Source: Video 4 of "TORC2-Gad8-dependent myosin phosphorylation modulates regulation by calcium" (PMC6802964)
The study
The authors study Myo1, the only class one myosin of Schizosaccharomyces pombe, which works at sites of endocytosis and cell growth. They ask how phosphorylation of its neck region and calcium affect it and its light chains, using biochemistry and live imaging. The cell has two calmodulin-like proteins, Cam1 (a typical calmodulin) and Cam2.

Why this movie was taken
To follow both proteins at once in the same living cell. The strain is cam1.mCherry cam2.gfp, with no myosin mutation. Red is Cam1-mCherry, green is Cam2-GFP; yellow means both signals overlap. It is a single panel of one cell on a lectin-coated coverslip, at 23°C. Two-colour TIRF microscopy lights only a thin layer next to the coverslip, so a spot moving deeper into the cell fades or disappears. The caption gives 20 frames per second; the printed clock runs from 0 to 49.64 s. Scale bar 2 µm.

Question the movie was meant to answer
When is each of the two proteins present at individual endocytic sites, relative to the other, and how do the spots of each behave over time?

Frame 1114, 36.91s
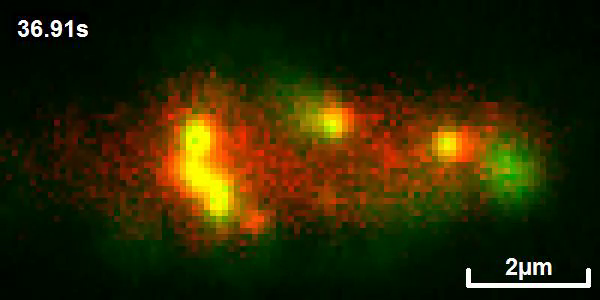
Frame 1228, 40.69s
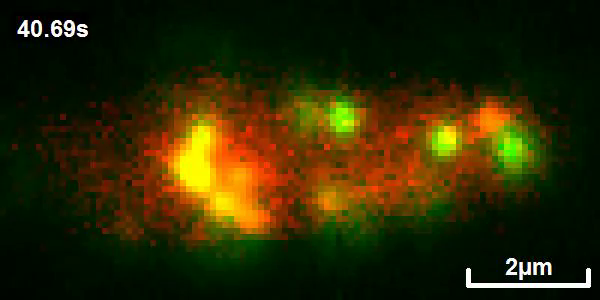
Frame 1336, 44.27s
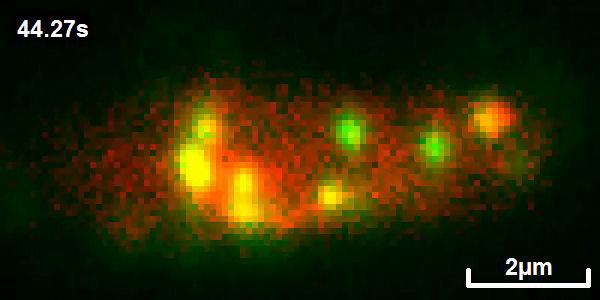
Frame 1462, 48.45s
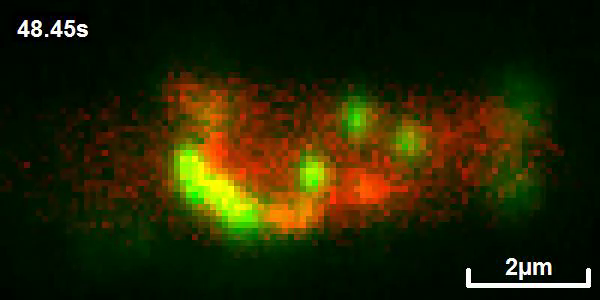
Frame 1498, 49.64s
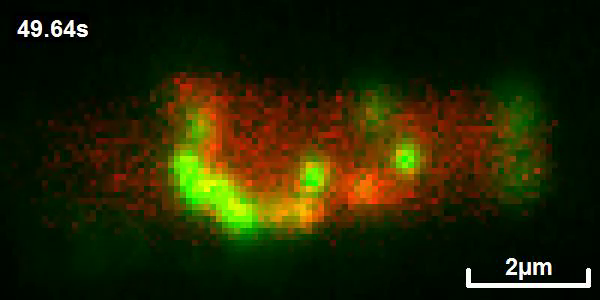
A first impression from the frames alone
Cam2 stays on a patch for seconds after Cam1 is largely gone, first nearly at rest and then mobile. Seen: both patches lose most of their Cam1 by about 41 s, yet compact Cam2 spots remain for another 8 s or so. The one beside the former third site stays within about 0.25 µm for over 3.5 s before fading late; the far-end-side one wanders, dims, and brightens again by 48.8 to 49.6 s. Known from other work: Myo1 stays at the membrane while the actin patch moves in. Inference: Cam2 has a second binding partner on the coat, actin network or vesicle, and Cam1 loss is a separate step before departure rather than a result of it. If Cam2 outlasts patch actin, it could mark a later vesicle or endosome stage.

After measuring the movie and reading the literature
Cam2 outlasts Cam1 on departing endocytic patches
At two of five measurable endocytic sites in one fission yeast cell, the calmodulin Cam1 falls below a fifth of its level while the related protein Cam2 stays on the same spot for about 6 more seconds as the spot shifts or wanders, which the authors already report as Cam2 riding on the new vesicle.

When a fission yeast cell internalizes a patch of membrane, Myo1 and its calmodulin Cam1 arrive first and Cam2 follows. The first reader noticed two patches that keep Cam2 for seconds after Cam1 has gone. What Cam2 is bound to cannot be tested here: the movie has no Myo1, actin or vesicle marker, and no other two-colour movie exists.

The observation holds for those two patches, out of five that could be measured in this one cell. In A, Cam1 passes half of its plateau at 40.6 s and from 43 to 48 s is no brighter than empty cytoplasm (11.7 against 10.4), while Cam2 keeps about 80% of its peak until about 48.5 s. In B, Cam1 passes half at 39.8 s but lingers at about a fifth until 48 s; Cam2 keeps about 70%, dips, and brightens again. Both tracks are continuous. Bleaching and defocus do not explain the loss, because another patch turns brightly red meanwhile. The red plateau is clipped, so the fractions are approximate.

The motion needs correction. A jumps 0.26 um at 41.5-42.5 s and only then sits still; B drifts from 41.2 s and wanders 0.7 um. In three patches (A, B, E) movement follows Cam1 half-loss by 0.7-1.4 s. In the other two (S3, C) it does not follow, and in C both colours vanish together. So Cam1 loss is not shown to be completed before departure. A comparison of moving spots in the Cam2 movie and the Myo1 movie also failed to separate the two proteins: 6 of 43 tracks against 3 of 23, with known tracking faults.

The paper already reports the result. The caption of this movie says Cam1 leaves before scission and Cam2 stays on the internalized endosome. Figure 6 shows Cam2 moving in with Sla2, and Cam2 foci in cells without Myo1. Figure 7B averages 65 events. An independent group found Cam2 on puncta away from actin patches when it cannot bind Myo1 (PMC4527290).

What is left concerns measurement. The paper times scission from a fixed 5x5-pixel region and attributes the drop to the vesicle leaving the lit layer. In A and B a fixed region loses half its Cam2 at 42.6 and 43.8 s, but the tracked spots stay bright about six seconds longer. Whether that matters for the 65 published events is unknown. I judge ordinary vesicle release with Cam2 attached about 85% likely for these two patches.

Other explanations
1. Late spots are different patches: about 3%. Against: unbroken tracks in A and B; largest step about 0.26 um.
2. Red bleaching, defocus or clipping: about 3%. Against: other patches are bright red at the same time; cytoplasmic red falls about 18%; late values are unclipped. For: red loss fractions are approximate because the plateau is clipped.
3. Cam2 stays on membrane Myo1 that has lost Cam1 (light-chain swap): about 9%. For: A is nearly still for about 6 s after its step; Cam2 binds Myo1 in vitro; PMC4527290 finds Cam2 off patches when IQ2 is lost; some Video 2 Myo1 tracks also appeared to shift. Against: the authors describe Myo1 as immobile; B wanders 0.7 um; Cam2 foci exist without Myo1. Test needed: Myo1 with Cam2 in two colours; cannot be run.
4. A later vesicle or endosome stage without actin: untested. PMC4527290 gives about 7 s assembly and 9 s disassembly for fimbrin patches, so 6-8 s of persistence is within ordinary actin-patch time.
5. B brightening at 48.8 s as new recruitment: disfavoured, since it is on the continuous track without new red; change of depth is simpler (inference).

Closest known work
Nearest: PMC6802964 (source, opened): same result, same interpretation. Left as new: only that in 2 patches the fixed-region drop precedes the tracked fading by about 6 s.
PMC4527290 (opened): wild-type Myo1 stays on the membrane as the fimbrin patch internalizes; Cam2-mCherry colocalizes with Myo1 in 100% of wild-type patches (which sits uneasily with a Myo1-independent Cam2 pool), but without IQ2 binding Cam2 goes to mobile and stationary puncta distinct from actin patches. No Cam1/Cam2 timing.
PMC6908435 (opened): tracks patches, infers scission from irregular displacement; no Cam1 or Cam2 in passages read.
PMC6977972 (opened): single-molecule turnover in patches; no Cam2 in passages returned.
PMC9303947 (opened): calcium dissociates Cam1 from Myo1; no Cam2 timing in passages read.
PMC3828377 (opened): uses Cam2 as a proxy for Myo1.

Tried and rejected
Automatic linking over Videos 2, 3, 4: picks up the clock and scale bar as immobile tracks, merges neighbours, and the Video 2 output was cut off; its long-lived moved tracks occur at about the same rate for Cam2 (6/43) and Myo1 (3/23), so my earlier statement that Video 3 repeats the finding and Video 2 lacks it is withdrawn. D2 unusable (track jumps to a neighbour). A after 49.2 s jumps toward B, discarded. Sammons et al. 2011 was not found in the open collection.

